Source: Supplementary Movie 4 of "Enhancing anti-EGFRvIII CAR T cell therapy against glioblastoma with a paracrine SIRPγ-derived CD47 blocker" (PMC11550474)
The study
The authors engineer human T cells with a chimeric antigen receptor (CAR) against EGFRvIII, a tumour-specific form of the EGF receptor. Some also secrete SGRP, a SIRPγ-derived protein that binds CD47, a surface protein that restrains phagocytes. They test these cells in culture and in mice.

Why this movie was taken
It is one of a set of co-culture time-lapses comparing CAR T cells of different target, with or without SGRP, on tumour cells with or without EGFRvIII. Here U251vIII cells (human glioblastoma line made to express EGFRvIII) are cultured with anti-EGFRvIII-SGRP CAR T cells. Tumour cells carry a nuclear-restricted EGFP (green), used as a viability reporter; CAR T cells carry mCherry (red). Single panel, brightfield with fluorescence overlaid, Incucyte, 10X objective. Tumour cells were plated 24 h before T cells were added; images every 4 h for 72 h. No clock or scale bar is visible in the frames seen; the effector-to-target ratio of this movie is not stated (1:1 in the related figure).

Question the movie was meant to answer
How do the tumour cells and the T cells behave over time when cultured together?

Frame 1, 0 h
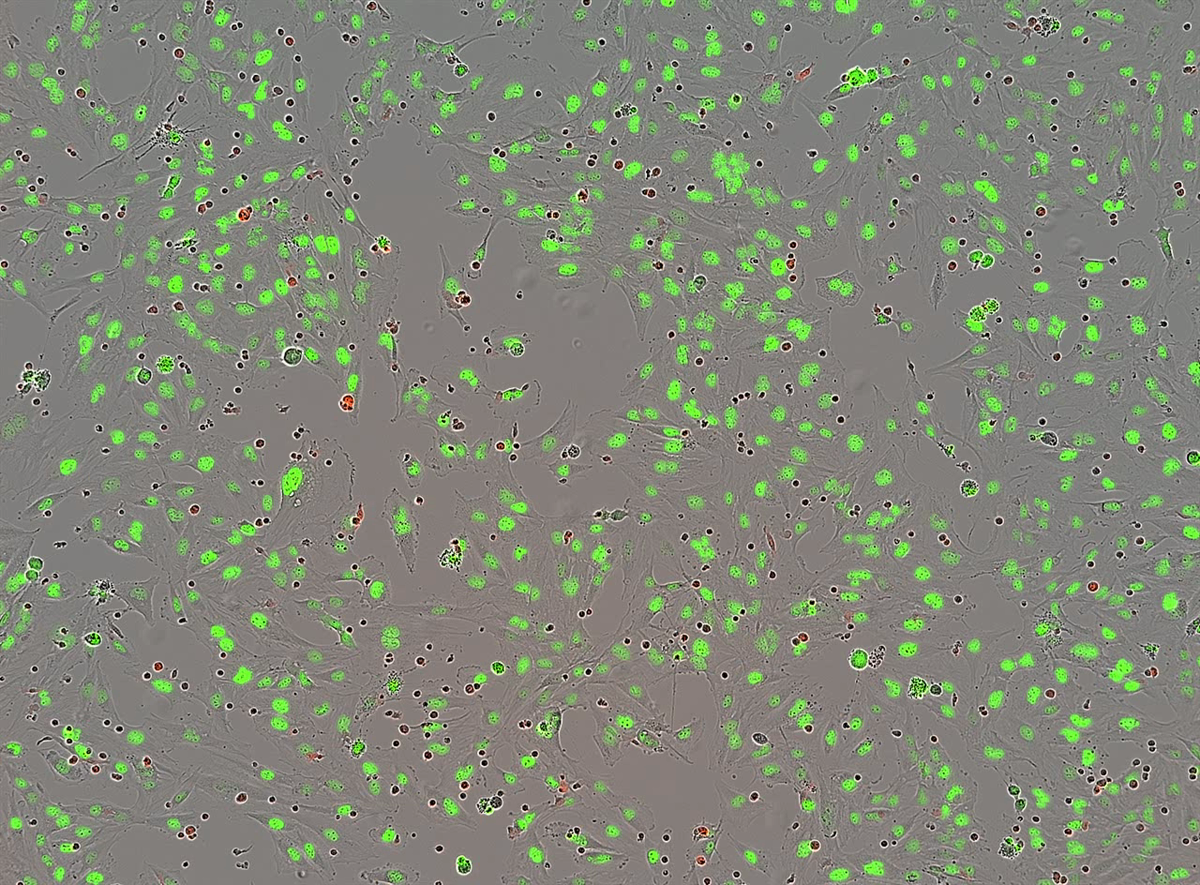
The U251vIII glioblastoma cells form an adherent sheet. They display EGFRvIII, the antigen these T cells are engineered to recognise. When a CAR binds it, clustered receptors signal through the T cell's own activation machinery. In other work this leads to polarised release of perforin and granzymes, cytokine secretion and, over a day or more, T cell division. The secreted SGRP should also mask CD47, but that mainly matters to phagocytes. None are described in this culture, so the movie chiefly tests direct T cell killing.

At the start the tumour population is largely intact. Its cells are flat and spread, with broad lamellae and long processes, and hundreds keep nuclear EGFP, so most have viable, reporter-retaining nuclei. One giant cell with an enlarged nucleus is probably polyploid, common in this line. A few rounded or blebbing cells are either dividing or already dying, probably background turnover, though early killing can't be excluded.

The T cells are small, round and mostly single, scattered over the sheet and the bare gaps, as expected of cells that have recently settled. Only some show clear mCherry; the rest may express it weakly or be untransduced. A few are elongated, perhaps already crawling, but large activation clusters have not formed.

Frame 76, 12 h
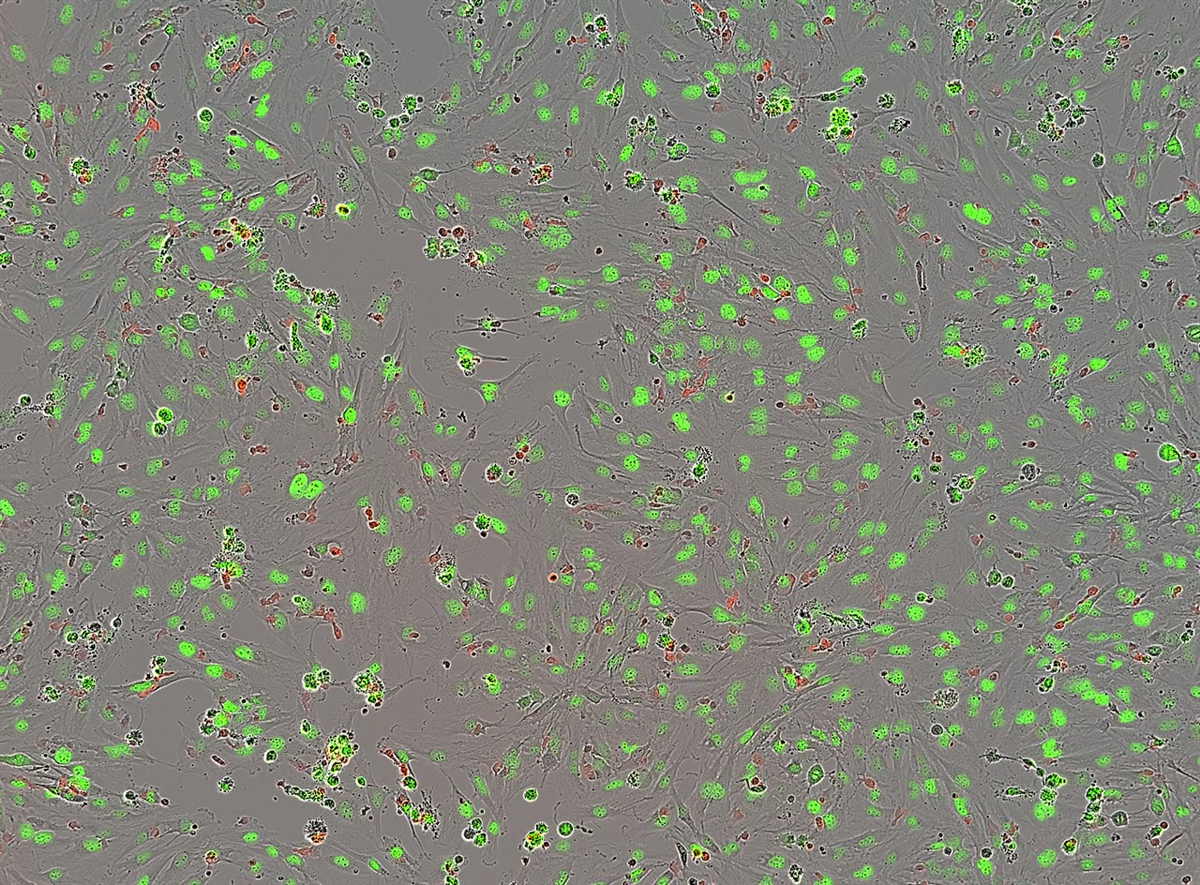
The T cells have engaged the tumour sheet, and local killing that starts by 4 h is well established by 12 h. Most of the small round T cells are already gone by 4 h, replaced by elongated, flattened cells lying on or between tumour cells, as expected when T cells adhere, crawl and form synapses. In the companion culture whose T cells carry an anti-CD19 CAR, most are still small and round at 4 h, so this change probably follows antigen recognition. T cells with clear mCherry rise about threefold by 12 h. That is early for much division, so activation probably raises reporter expression, and flattening may make it easier to see.

Clusters of rounded, blebbing tumour cells roughly double by 4 h and triple by 12 h, often with mCherry-positive T cells against them; in the anti-CD19 culture they stay level. The blebbing and contact suggest granzyme-driven apoptosis, though the frames cannot show granule release. Many of these cells still hold EGFP, so a nuclear count would understate early killing.

Most tumour cells remain spread, extend into some bare gaps, and at 4 h a few carry metaphase plates. Spreading and division therefore still offset the loss.

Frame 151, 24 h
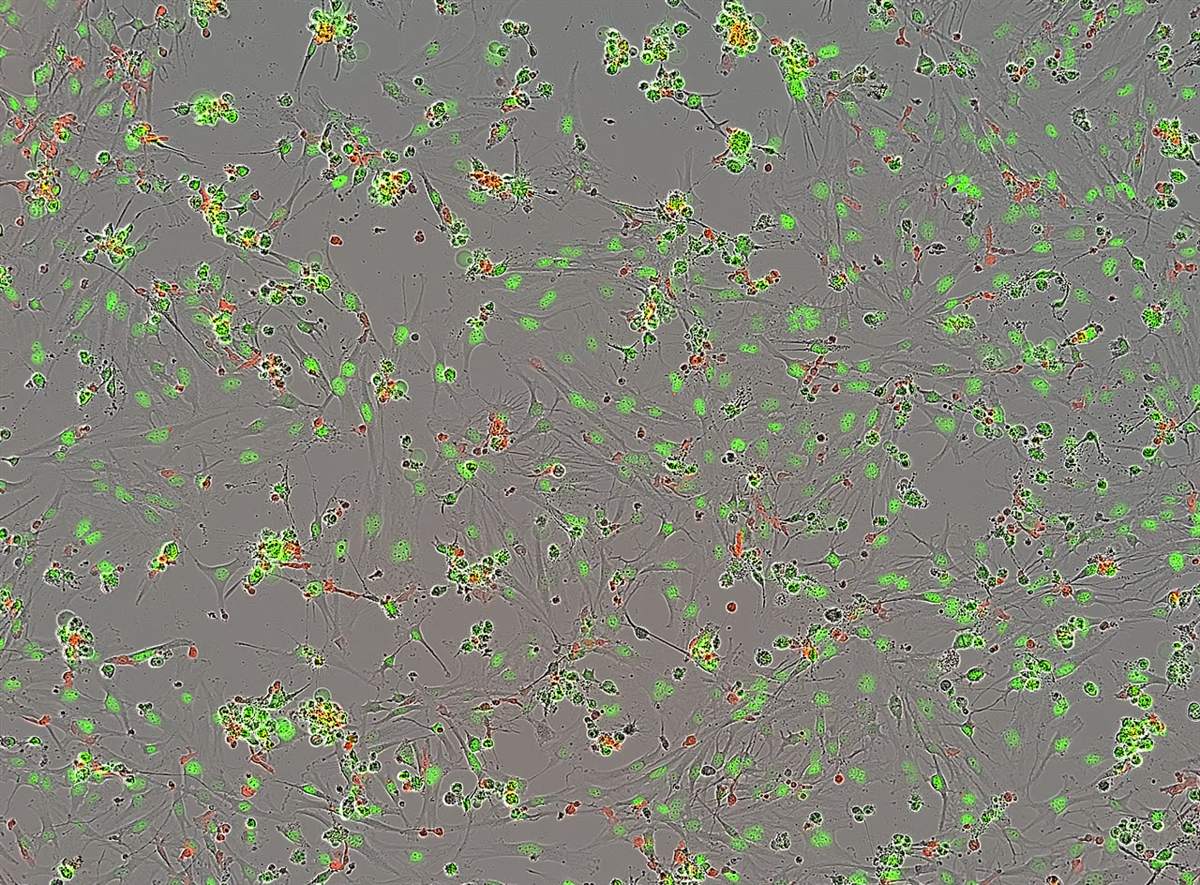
Killing now outpaces the tumour cells' ability to hold the sheet together. Most cells are still spread at 16 h, but by 20 h many have shrunk onto thin processes, and by 24 h wide bare gaps separate the survivors. Such thin tails are expected when a cell's body contracts while its last adhesions still hold.

The dying cells gather into grape-like clumps with mCherry-positive T cells among them. One tumour cell, probably the same large paired nucleus throughout, is flat at 12 h, flanked by blebbing cells by 16 h, and drawn into a T cell-rich clump by 24 h. This fits T cells attacking neighbours in turn, although loose corpses may also simply stick together.

Some corpses carry pale balloons faintly filled with EGFP, so the reporter has escaped the nucleus into a swollen bleb. Swelling suggests a leaky membrane taking up water, as in secondary necrosis or pyroptosis, but a balloon that still holds EGFP has not yet burst. EGFP in attached, flat nuclei has also dimmed by about a third since 0 h, against under a tenth in the anti-CD19 culture, so bleaching is not the main cause. Stressed cells may make less reporter, or leak it through damaged nuclear envelopes, which T cell hits cause elsewhere (PMC8410835). T cells look more prominent, but division cannot be separated from recruitment or brighter mCherry.

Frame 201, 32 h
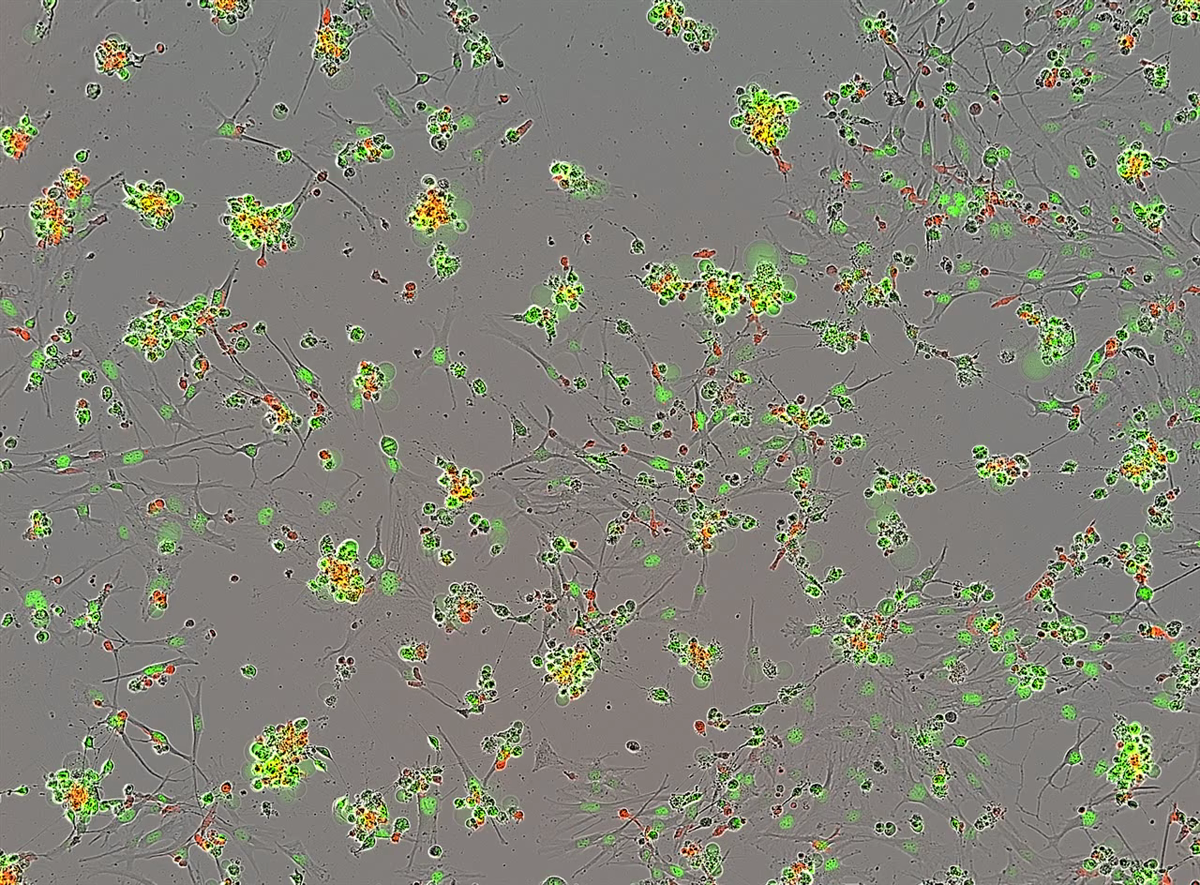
The tumour sheet now breaks up, as killing removes cells faster than survivors can refill the gaps. Bare areas join between 24 and 28 h and widen by 32 h, leaving islands and thinly stretched cells. Far fewer flat EGFP-positive nuclei remain, so the viability reporter is catching up with the earlier injury.

The dying cells and T cells pull into compact, rounded aggregates, many with mCherry-rich cores and EGFP-bearing corpses around them. Activated T cells elsewhere stick to each other through LFA-1 and ICAM-1 (PMC6143661), which probably helps gather this material as tumour adhesions fail. T cell division inside is possible but unresolved. Pale EGFP-filled balloons beside several aggregates show reporter held in swollen blebs, so these corpses are probably leaky but have not all burst.

Killing remains uneven: denser patches persist despite T cells among them, perhaps because local T cell numbers or EGFRvIII levels differ. Some tumour cells still enter division under attack: one rounded survivor at 28 h and another at 32 h, the latter beside a T cell-rich clump, carry a bar across the middle that matches a metaphase plate, though the frames do not show daughters.

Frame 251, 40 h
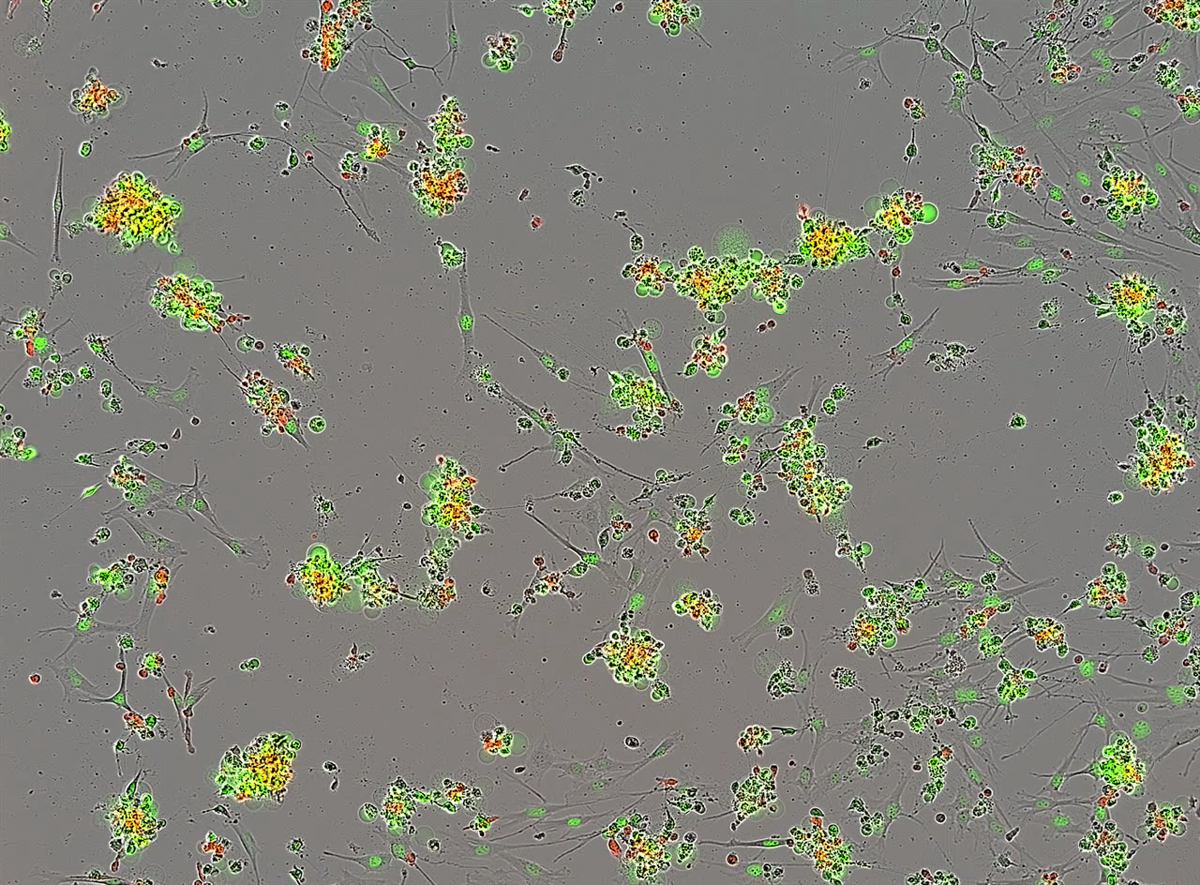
T cells are now clearing a tumour patch that had seemed to hold out. At 32 h, the dense patch beside the upper gap had many crawling T cells among spread tumour cells. By 36 h T cells and rounded tumour cells are gathering into clumps there, and by 40 h much of its exposed side is bare. Delayed killing therefore explains at least this patch better than lasting resistance. Survivors deeper in it and in the lower sheet stay spread with EGFP-positive nuclei, many dim.

The aggregates are also merging: several separate clumps near one edge become fewer, larger masses between 36 and 40 h. With little attached tumour left between them, they can probably drift or be pulled together by sticky T cells. Fewer elongated T cells remain on the open surface, probably because many have joined these masses, though death or weaker mCherry could contribute. A bright EGFP-filled balloon on one clump shows that reporter is still escaping nuclei into swollen blebs, which hold it and so have not yet burst.

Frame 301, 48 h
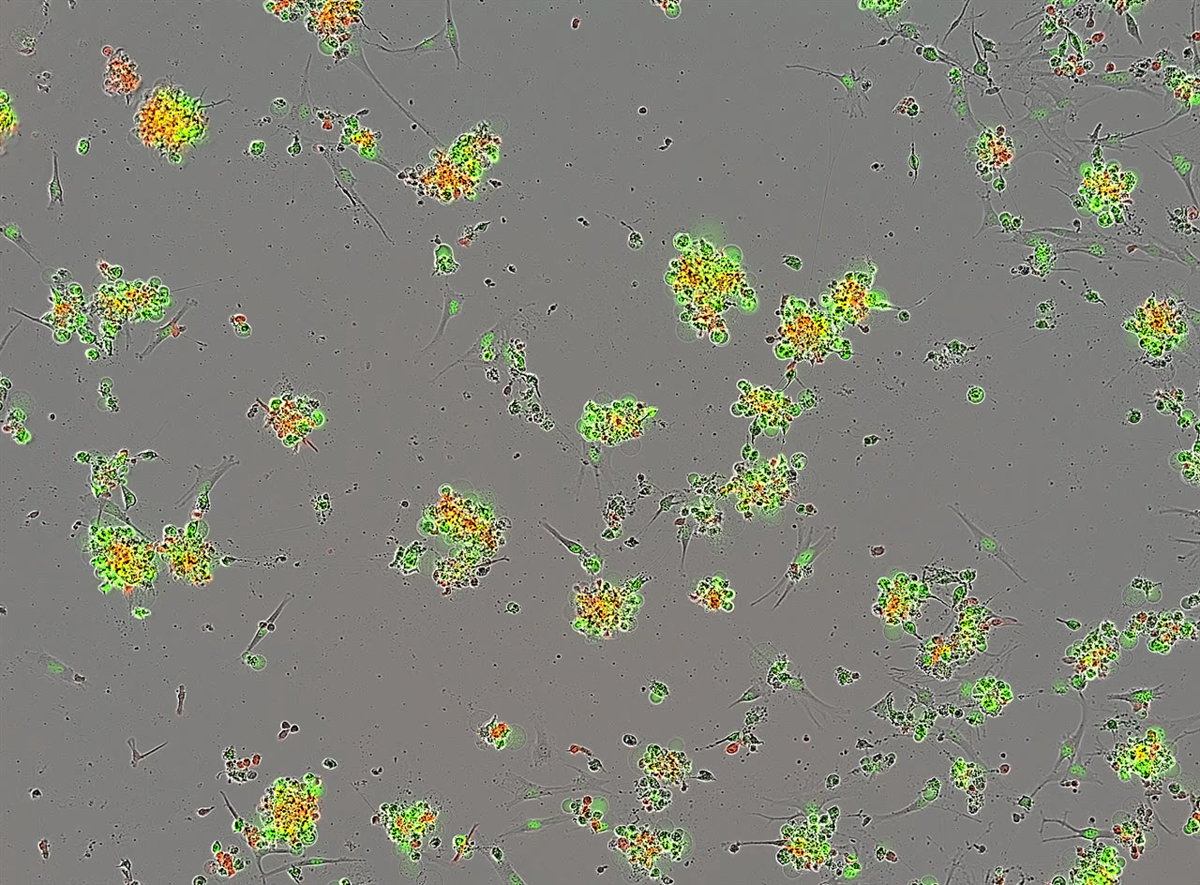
The last dense tumour refuges are now failing as well. The lower patch still held many spread cells at 40 h, but by 48 h it is mostly T cell-containing clumps with bare gaps between them. The upper patch and the lower sheet have thinned too, so delayed killing again fits better than lasting resistance.

Killing remains uneven cell by cell. One isolated tumour cell narrows by 44 h with a T cell against it, yet at 48 h it is still attached with an EGFP-positive nucleus. That contact may be unproductive, or death may take hours or need several T cells.

The aggregates merge and shift across bare areas between frames. A chain of clumps compacts by 44 h and takes in a neighbour by 48 h, suggesting sticky but weakly anchored masses. One small clump becomes mostly mCherry as its EGFP fades, probably because corpses leak or degrade the reporter while T cells persist. EGFP left in clumps therefore should not be read as survival.

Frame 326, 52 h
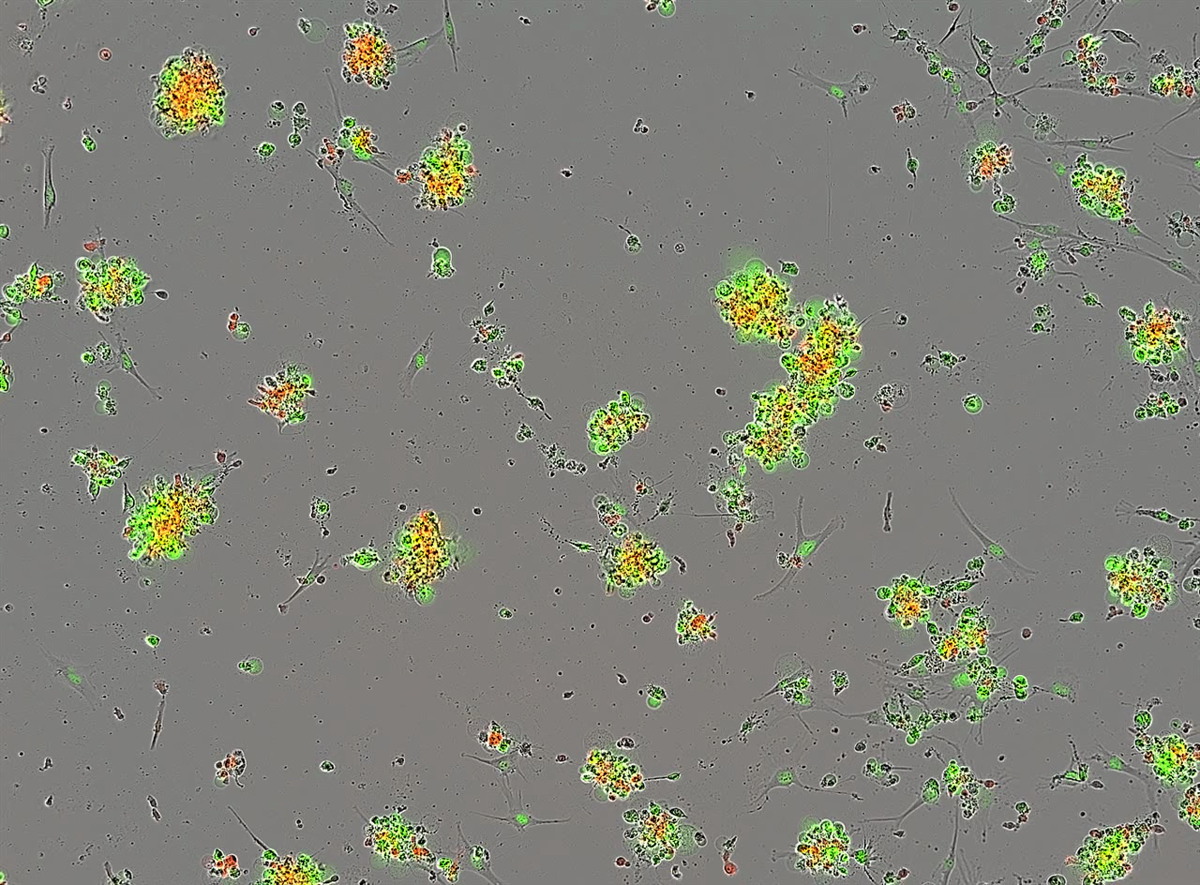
Little attached tumour remains to be killed, so the main change is now consolidation of the T cell–corpse aggregates. Near the centre, several separate clumps close up into one nearly continuous mass, and two pairs elsewhere fuse and round up. Adhesive T cells probably pull neighbouring clumps together once their last tumour tethers fail, though passive drift could also bring them into contact. Larger masses therefore do not by themselves show T cell division.

Killing continues among the stragglers. A spread cell with T cells beside it at 48 h is replaced by rounded, blebbing bodies, and another cell thins to a narrow body trailing beaded fragments, probably the remains of a retracted process.

One contacted cell does the opposite: drawn into thin processes at 48 h, it has broader lamellae at 52 h and keeps its EGFP-positive nucleus, with T cells still against it. Shrinkage can therefore be reversible, and contact does not guarantee prompt death. Low EGFRvIII, sublethal hits or tired T cells could each explain this.

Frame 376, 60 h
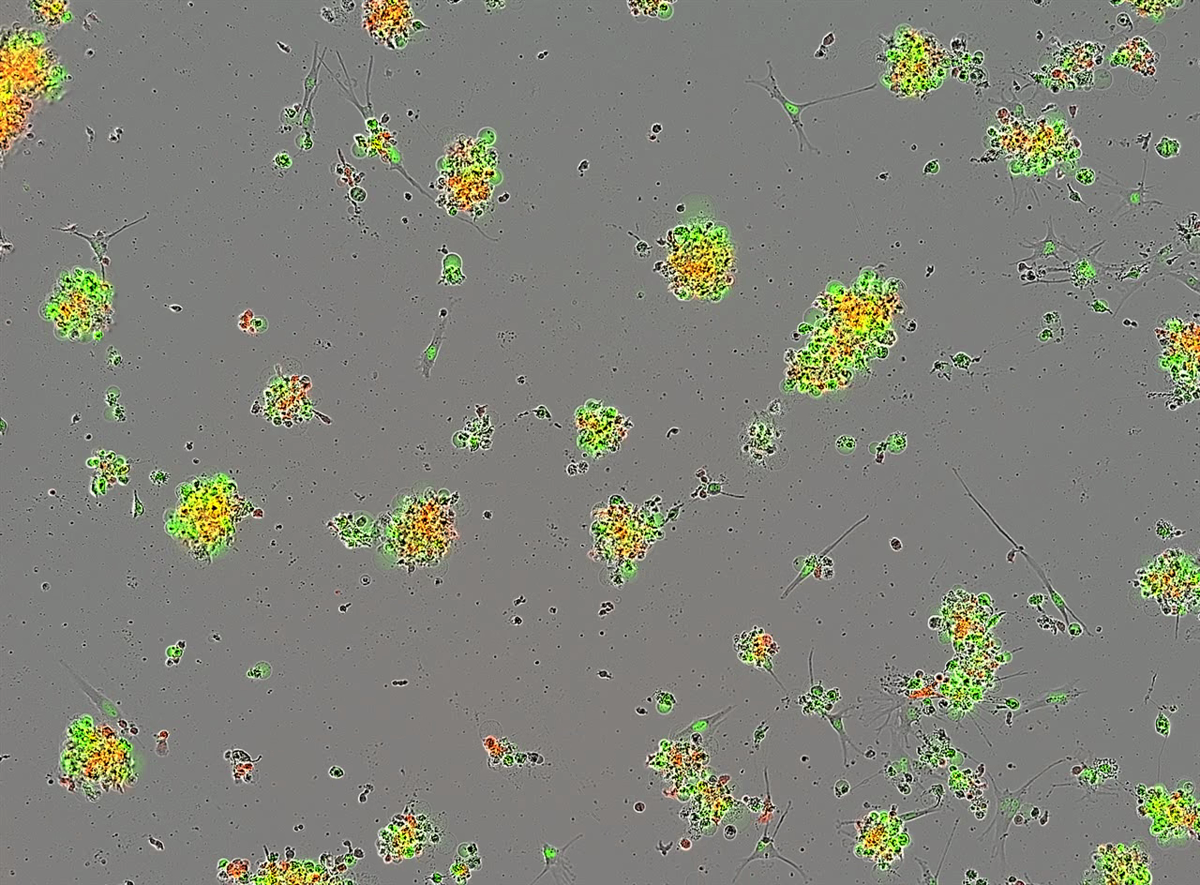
The aggregates now behave as floating or barely anchored bodies, while T cells pick off many of the attached survivors. A large mass leaves its upper-left site by 56 h and probably joins another at the field's edge, and a new one appears near the lower left by 60 h without a local precursor. Such traffic means T cell or EGFP signal within one field can change without division or death. Of the central chain, the upper clump separates and rounds up while the others stay joined, so adhesion within that mass was partly reversible.

Many upper-right stragglers collapse into clumps, though a few stay spread. One spindle-shaped tumour cell, contacted by T cells and still spread at 56 h, is by 60 h a smooth, round body with EGFP spread through it and dark bars across it. That looks more like a mitotic cell than a blebbing, dying one, so a contacted cell may still be dividing, although rounding from injury cannot be excluded. The isolated contacted cell that re-spread earlier looks compact at 56 h yet drawn out and EGFP-positive at 60 h, still in the same place and with T cells against it. It has thus withstood or repaired injury for at least 16 h.

